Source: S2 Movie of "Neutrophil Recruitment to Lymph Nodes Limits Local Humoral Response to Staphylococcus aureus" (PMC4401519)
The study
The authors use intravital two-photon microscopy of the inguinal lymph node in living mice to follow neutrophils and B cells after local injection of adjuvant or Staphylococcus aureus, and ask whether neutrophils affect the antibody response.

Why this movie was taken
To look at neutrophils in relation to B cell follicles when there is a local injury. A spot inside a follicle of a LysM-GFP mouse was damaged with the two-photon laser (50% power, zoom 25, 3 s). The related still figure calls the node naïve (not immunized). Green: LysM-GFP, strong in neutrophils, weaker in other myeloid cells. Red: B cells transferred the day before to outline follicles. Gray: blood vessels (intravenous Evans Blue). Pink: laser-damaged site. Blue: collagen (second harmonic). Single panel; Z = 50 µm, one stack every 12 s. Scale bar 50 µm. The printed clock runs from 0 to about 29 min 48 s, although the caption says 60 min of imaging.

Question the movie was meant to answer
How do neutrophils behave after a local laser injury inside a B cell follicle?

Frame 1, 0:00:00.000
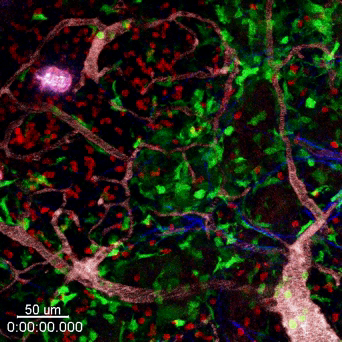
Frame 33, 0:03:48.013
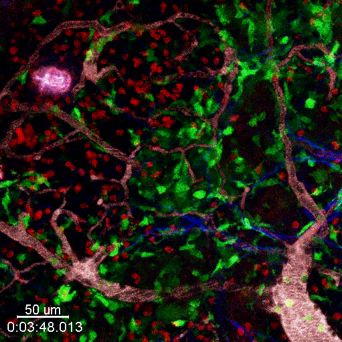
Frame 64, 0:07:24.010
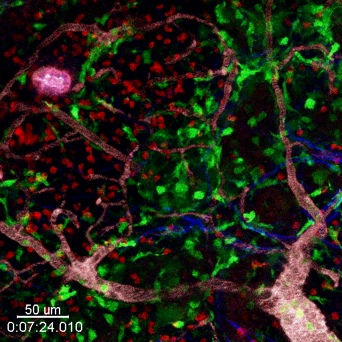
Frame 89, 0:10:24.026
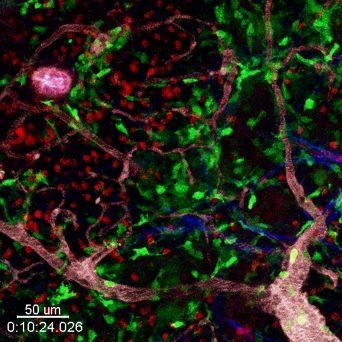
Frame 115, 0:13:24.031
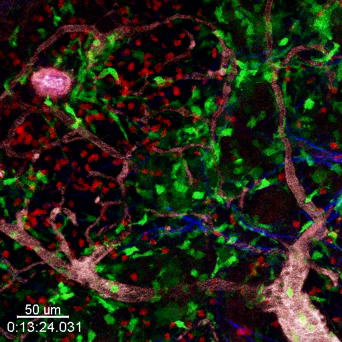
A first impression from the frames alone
GFP cells advance as one file toward the venule's narrow root, possibly against blood flow. Seen: over 0–9 min GFP cells extend from the broad bend toward the end where two thin branches join, and dye persists ahead of the front until they arrive. Established: postcapillary vessels usually collect blood from thin branches and widen downstream, and intravascular neutrophils can crawl independently of flow direction. Inference: if the thin branches feed this venule, the group crawled upstream toward the damage. That would mean a wound cue overrode shear or that flow had already stopped. The movie does not establish flow direction.

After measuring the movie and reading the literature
Neutrophils crawl inside a venule toward a wound
In one movie of a laser-burned lymph node, neutrophils moved along the inside of one small vein toward its narrow end beside the burn (10 of 14 tracked segments, none the other way), but which way the blood was flowing was never measured.

Blood-flow direction was not measured, and the movie offers one venule and one burn. Those limits come first, because the interesting part of the claim depends on them.

The movement itself is well supported. Of 14 GFP track segments in the venule, 10 moved toward its narrow root beside the burn, none moved back and 4 stayed. The front covered about 60 µm in just under 10 min at 6.3 µm/min, with drift of about 1 px. Early on the cells overlap the dye and most lie within the lumen; later many are outside. GFP cells also entered one thin branch, bent to its shape and replaced its dye. That branch leads away from the burn, so guidance by the burn is not a complete account.

Thin branches join at the root and the vessel is wider away from it, so normal drainage should run away from the root. In the unburned, CFA-treated node of S1 Movie, 45 of 160 tracks in the main HEV moved toward the wide end, 2 toward the narrow end and 113 neither; drift there adds a few pixels in part, and S1 side branches were mixed. This contrast fits reversed crawling near the burn, but it compares different mice, vessels and stimuli.

Was blood still flowing? Dye shadows give a weak answer. With GFP masked, the root's pattern turned over in the first 6 min much as in the right venule (0.12-0.14 against 0.07-0.18). It then persisted more (0.57; 0.31 with the vessel edge removed), while the right venule stayed at or below 0.20. Against this, the large vein reads 0.24-0.42 throughout, another trunk rises to 0.26, and small-patch ranges overlap. I read this as suggestive of early flow and later slowing in the packed venule. It does not show direction, and it does not show that the cells caused the slowing.

The paper reports that neutrophils left HEVs near the follicle and swarmed at the burn. Its burn figure, S1 Fig F-G, shows swarms in what appear to be other fields, with no column in a vessel; G draws no vessels. I found no account of the journey inside the vessel.

The nearest paper opened, PMC4192594, shows neutrophils crawling with and against flow in capillaries around a bacterial bead and impairing perfusion. In cremaster venules few crawl against flow. What is left as new is the setting: a sterile burn, a lymph node venule, and a one-way column before exit, seen once. Line scans before and after the burn, in several venules, would decide it.

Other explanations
1. Flow had stopped, slowed or reversed after the burn, so no shear was overcome. FOR: root lies beside the burn, recording starts after it. AGAINST: early dye shadows change from frame to frame like the right venule; this cannot exclude reversed or oscillating flow. About 0.4.
2. Carried passively by slow plasma. FOR: later dye shadows and GFP shift together. AGAINST: early dye pattern is barely retained (peak 0.16) while GFP is (0.79); later joint motion can be cells excluding dye. About 0.07.
3. Crawling outside the wall, over or under the vessel. FOR: z-projection; ring GFP is not negligible at time points 8 and 12 and is large later. AGAINST: early overlap with dye, capillary moulding. About 0.07 for the early front.
4. Undirected crawling. FOR: one vessel; a branch away from the burn was entered. AGAINST: 10 rootward, 0 back of 14 segments. About 0.15, and the cue is untested.
5. Drift, repeated frames or display: drift about 1 px. Under 0.02.
These overlap and do not sum to 1.

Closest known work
Nearest: PMC4192594 (opened). Neutrophils crawl in skin capillaries near an S. aureus bead, with and against flow, and impair perfusion; it also states that crawling is usually perpendicular to or against flow. Same: intravascular crawling near a focal stimulus, with blockage. Differs: infection, capillaries only occluded (no venules), no exit from them. Left as new: a sterile burn, a lymph node venule, and a column moving one way before exit, in one vessel.
PMC4007766 (opened): cremaster venules, 10.4 µm/min; crawling predominantly with or perpendicular to flow, few cells against (87.2% in WT, which I read as the with-or-perpendicular share). So rootward crawling would be the minority direction, if it was against flow.
PMC10503216 (opened): in vitro, 50% of long crawlers go upstream, needing ICAM-2; with flow off, cells lacking it crawl in all directions. No wound.
Liver sterile injury work is recalled only; my search did not find it.

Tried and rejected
Whole-region dye-texture correlation did not separate vessels (0.33-0.52 everywhere); the masked version separates them partly, with the big vein as an exception. Small 62-px patches: root at 6-9 min averages 0.34 (0.12-0.53) against 0.18 (0.05-0.31) and 0.13 (-0.04-0.27) in the right venule and left trunk, so the ranges overlap. A first front detector failed; local front following replaced it. Dye-shift correlation gave no early flow direction: weak peaks at -1 to -3 px, no consistent lag. Dye brightness between segments gave no clear link (printed in a check before that script failed). Side branches of S1 were mixed: branch 3 had 24% away from the trunk and 16% toward it, branch 2 almost none moving. In the main movie's big vein motion was nearly balanced (13% vs 18%). Kymographs of three other vessels showed no comparable wave.

